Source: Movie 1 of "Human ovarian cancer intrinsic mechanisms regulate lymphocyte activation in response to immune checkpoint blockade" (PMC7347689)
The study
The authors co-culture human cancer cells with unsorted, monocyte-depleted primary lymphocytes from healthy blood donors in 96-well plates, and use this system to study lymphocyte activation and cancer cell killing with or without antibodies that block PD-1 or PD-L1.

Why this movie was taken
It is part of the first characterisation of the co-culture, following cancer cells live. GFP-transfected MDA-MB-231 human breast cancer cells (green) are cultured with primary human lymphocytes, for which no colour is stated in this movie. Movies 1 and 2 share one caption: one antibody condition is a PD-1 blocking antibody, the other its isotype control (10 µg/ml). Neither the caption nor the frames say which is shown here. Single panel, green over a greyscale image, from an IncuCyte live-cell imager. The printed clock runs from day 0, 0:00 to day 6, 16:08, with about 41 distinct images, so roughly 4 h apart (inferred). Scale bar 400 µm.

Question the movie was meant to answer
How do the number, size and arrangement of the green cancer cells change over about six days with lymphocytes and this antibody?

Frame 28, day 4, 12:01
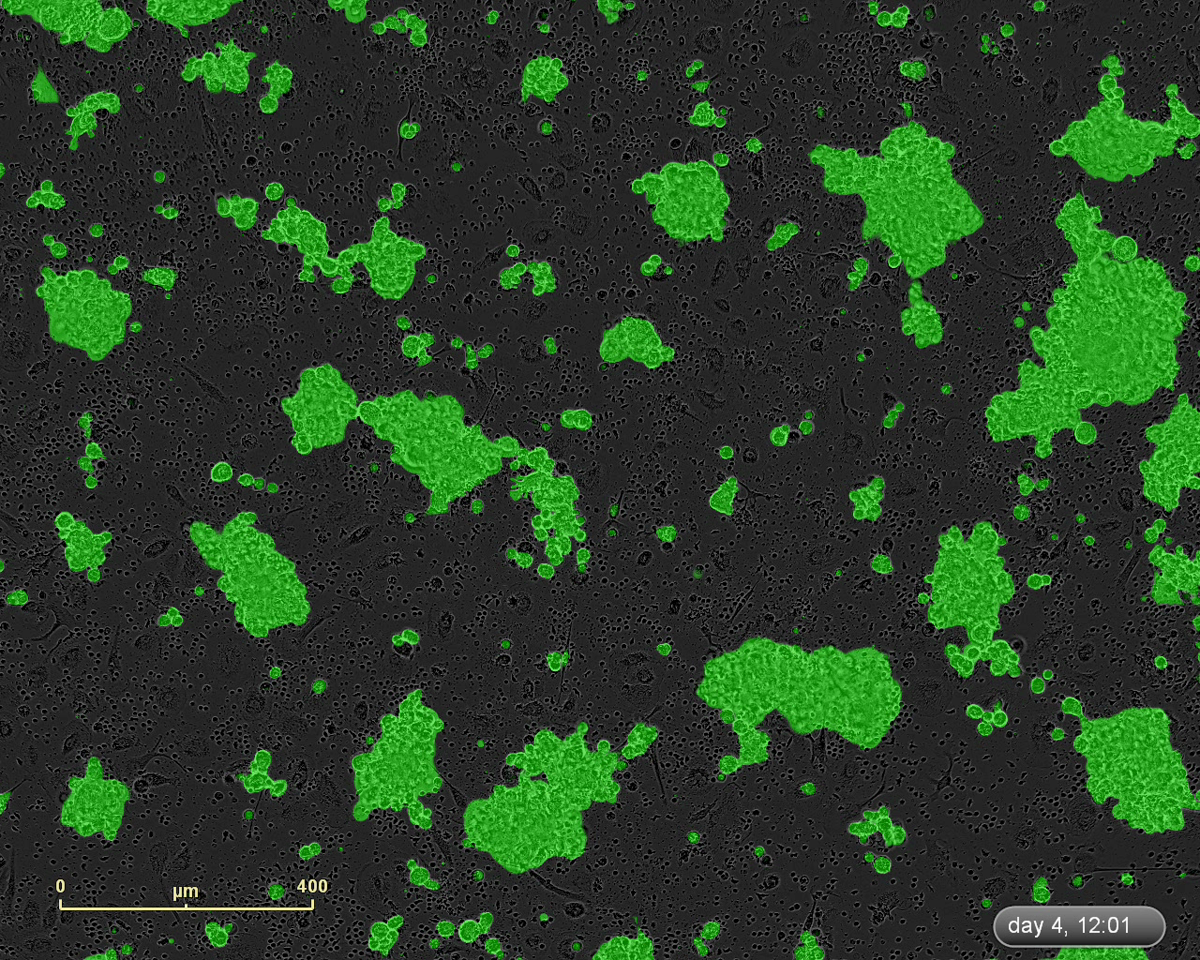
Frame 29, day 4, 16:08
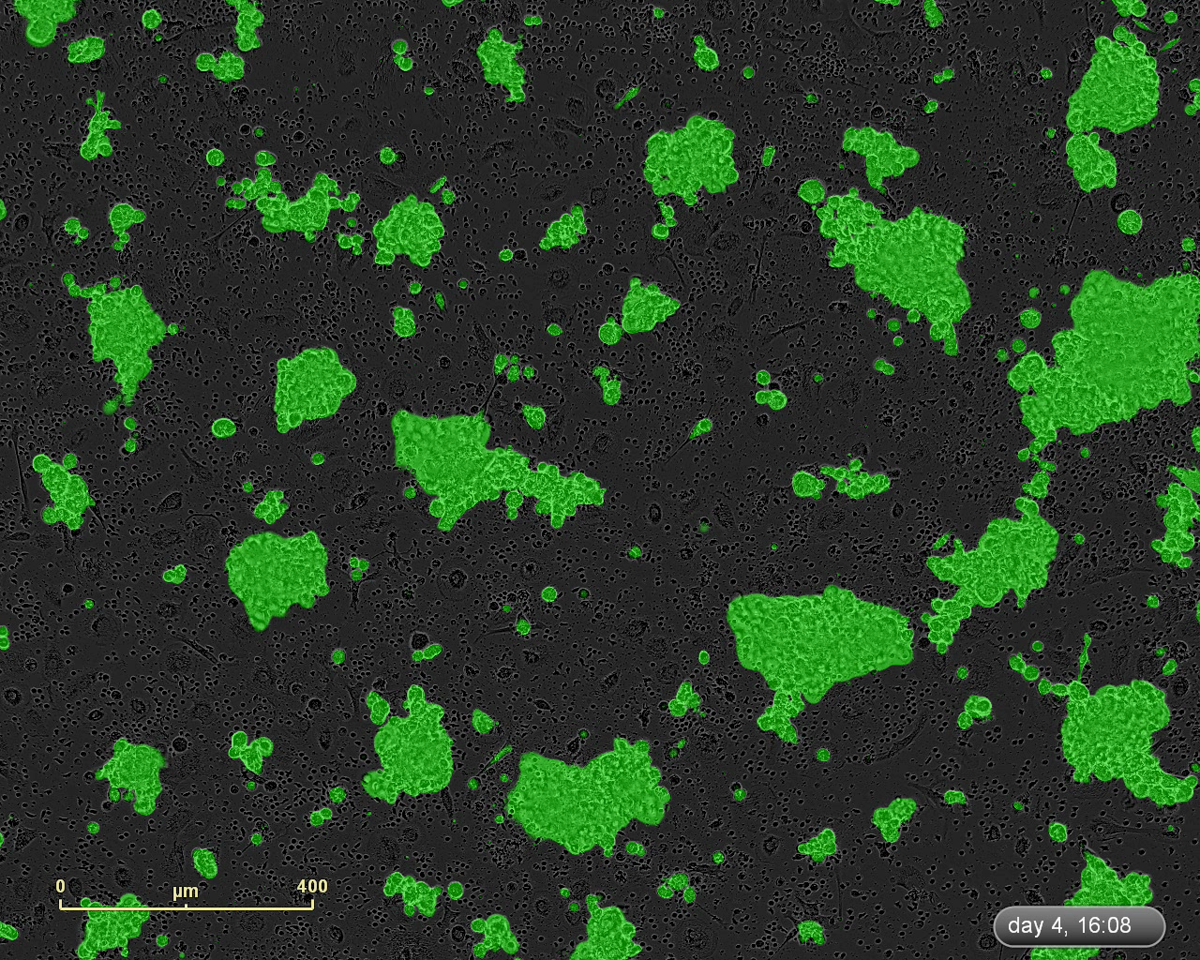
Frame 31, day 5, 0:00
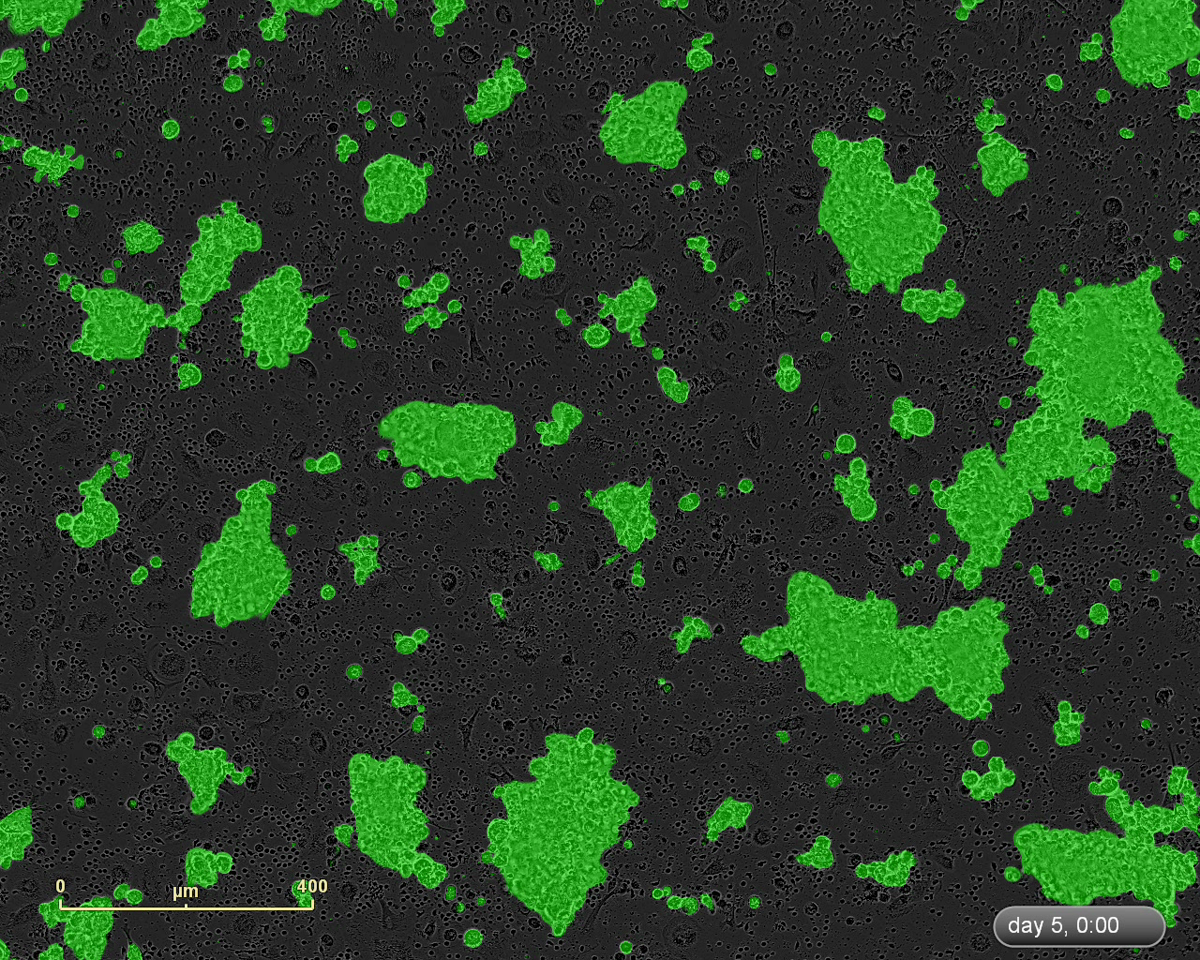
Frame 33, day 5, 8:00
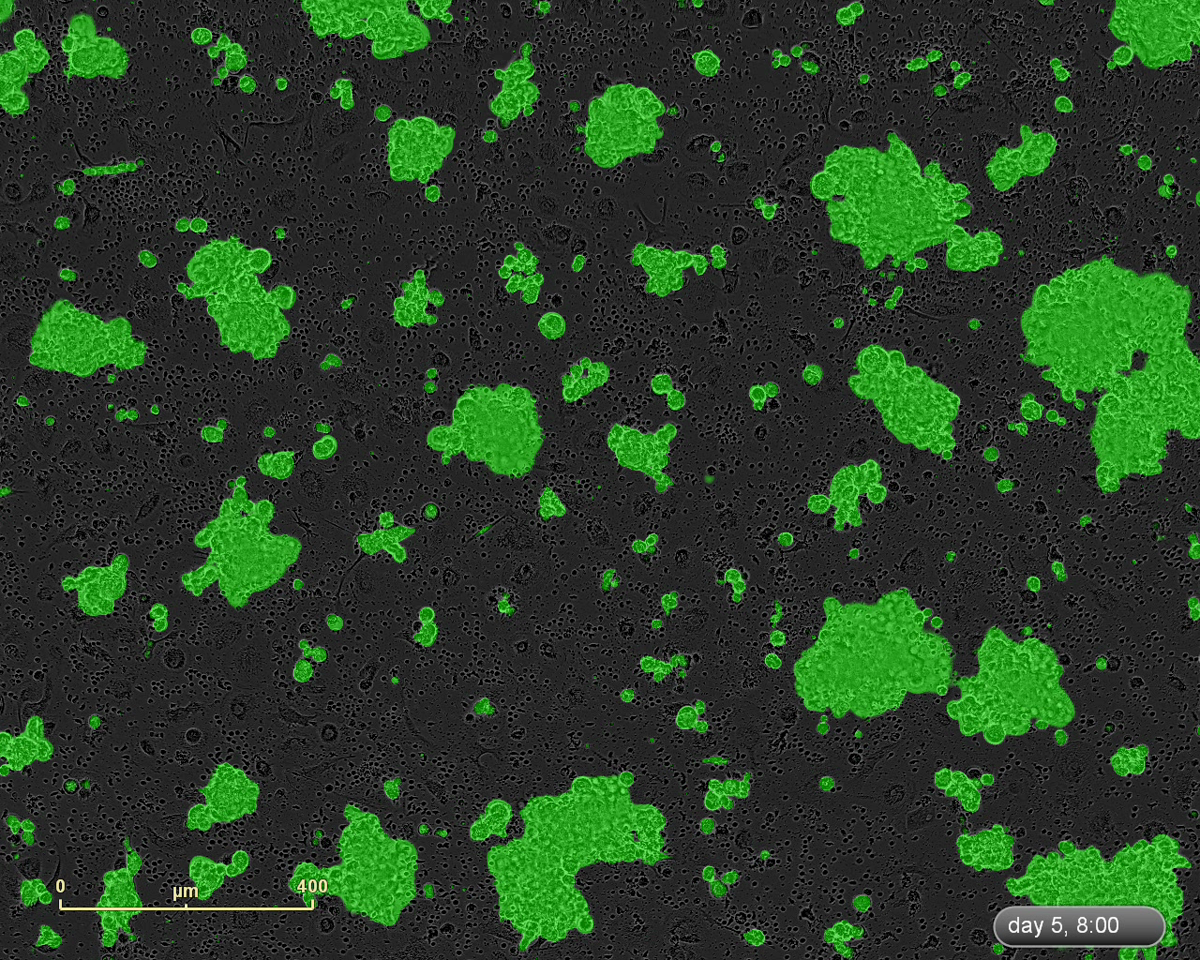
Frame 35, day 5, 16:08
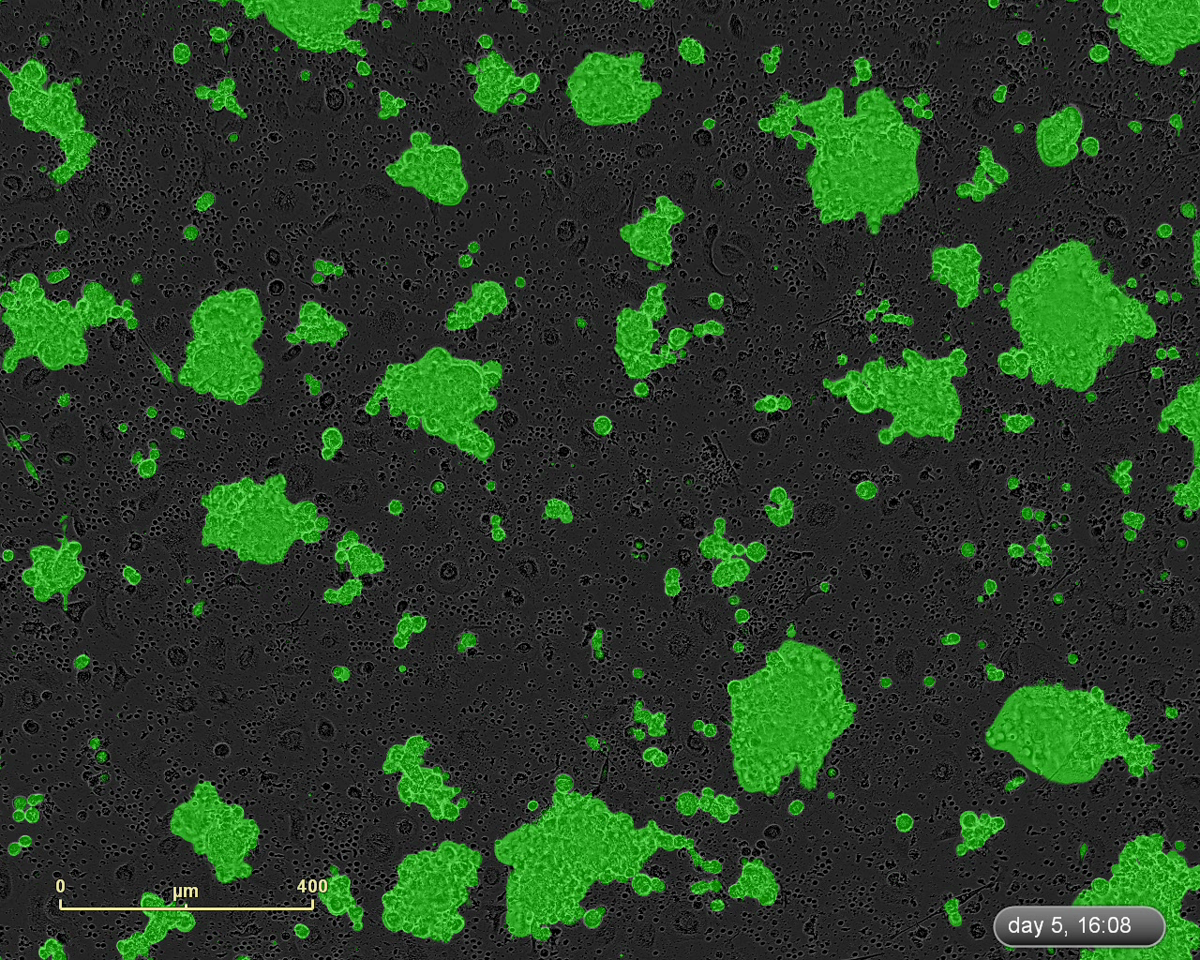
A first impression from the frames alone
Joins between tumour masses are provisional: masses that look fused part again as large, intact bodies. The frames show a broken string of small clumps becoming a chain of lobes by day 5, 0:00, and a separate mass docking onto a bar. Within 4 to 16 h these joins fail, leaving large compact bodies with no obvious spray of fragments. Over the same period notches and waists inside individual masses close. Simple liquid-like fusion predicts that contacts broaden one way. A probable explanation is that adhesion across a new boundary needs hours to mature, while drift or fluid shear tests it first. If so, aggregate size is set by both coalescence and mechanical separation, and counting bodies would misread splits as growth or killing. The matches across 4 h gaps are tentative.

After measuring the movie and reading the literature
Some joined tumour clumps part again whole
In two movies of breast cancer cells grown with lymphocytes, 4 of 9 measured joins between clumps of cancer cells came apart again within 8 hours, usually leaving both clumps whole.

Joins between clumps in this co-culture are often temporary, but not always. Of 9 detected joins in the two movies, 4 failed within 8 h and 5 held for at least 8 h. What breaks them is untested: no adhesion block, fast imaging or still-plate control exists, and the one test of maturing adhesion possible here did not support it.

The clearest case is the lower-right pair. It is 216 µm apart at day 4, 20:09, one body with a 92 µm neck four hours later, two bodies at day 5, 4:01, touching at 8:00, bridged by about 41 µm at 12:01, and 211 µm apart at 16:08. Summed area changes by 1-4% per step after the first join, so these are almost certainly the same bodies. At the first contact it fell 16%, which leaves room for overlap. The upper-right assembly also loses a lobe, but it touches the frame edge and matching is weaker.

Across both movies the detector found 9 joins and 8 splits. Excluding contacts narrower than about 17 µm left 8 and 8; other settings gave 7 and 6 up to 14 and 17, with mirrored controls at 0-1. Splits are real and common; an exact balance is not shown. Both parts were at least 4,000 px in 4 of 9 splits, so many events shed a modest piece from a larger mass. Mean body size rose to day 5, fell by over 40% and partly recovered; edge effects contribute.

The first reader suggested that drift or shear tests immature contacts. Clumps moved about 37-39 µm per 4 h independently of their neighbours and of size, which argues against shared flow, although steps above 90 px were excluded. Failed necks were 6-92 µm and held ones 11-76 µm, an overlap that is not significant at five against five. One join that had rounded up reopened 16-24 h later. Small green pieces near the main pair rose from 15 to 26 over frames 31-34, so cell death at bridges is not excluded, although they did not rise across the final split.

The source paper plots total GFP and caspase counts and uses the movies for killing. The nearest opened paper is a melanoma study in which one bridge separated within 4 h under anti-CD44. What is left is a spontaneous, counted case in MDA-MB-231 with lymphocytes, and a practical point: body number in such assays can change without growth or killing.

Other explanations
(a) Overlap or near-contact at different heights instead of a true junction: about 25% as the general cause. For: single-plane widefield; 16% area loss at frame 31; the frame-33 contact is about 6 µm. Against: cells fill the 41 and 92 µm bridges; splits remain when contacts below about 17 µm are excluded.
(b) Fluid shear or plate movement: about 15%. For: frame offsets show repositioning. Against: after correction neighbours do not move together. Tracking kept only steps below 90 px, so brief large displacements are undersampled and not excluded.
(c) Killing of bridge cells: about 15%. For: small green pieces near the pair rose from 15 (frame 31) to 26 (frames 34-35), and the paper shows death rising after day 3. Against: no rise across the last split (26 and 26); no death dye in the movie.
(d) Wrong matching: under 10% for the lower-right pair (areas agree, mirrored null near zero); about 35% for the upper-right lobes.
(e) Active pulling by edge cells: a possible motor within the best explanation, not separable here.
These overlap and need not sum to one.

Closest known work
NEAREST: PMC5338862 (opened, keyword passages). Melanoma aggregates in Matrigel with anti-CD44: one bridge formed at 48 h and the cells separated at 52 h. Same: a new bridge fails within about 4 h. Different: there under CD44 blockade in gel, a single case; here no CD44 blockade, on a plate, several events including large bodies.
PMC4366230 (opened, keyword passages) and PMC6590889 (opened, keyword passages): breast tumour aggregates coalesce, MDA-MB-231 in the latter; the passages returned mention no undocking.
PMC11820107 (opened, keyword passages): DU 145 spheroids in microwells; neck grows one way, mostly in the first 3 h.
PMC7387529 (opened by keyword, no match): spheroid fusion beyond liquid drops.
PMC7847029 (opened, keyword passages): MCF-7 clusters cohesive by 5 h in a flush test.
PMC5814572 (abstract opening only): active colloid clusters break and merge.
LEFT AS NEW: repeated spontaneous parting of large MDA-MB-231 clumps in lymphocyte co-culture, with a first count.

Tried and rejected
Repeated frames: rejected (duplicates only at 41-43). Stage displacement: present but cannot separate two bodies in one field. Shared flow: not found. Neck width as a predictor of fate: not significant. Contacts merely thin: splits remain with contacts below about 17 µm excluded. Background registration before about frame 27 is weak, so motion uses frames 29-41. Neck fit for the frame-29 split is poor (mismatch 0.23) and is not used. Antibody arms not compared: few events, identity unstated.

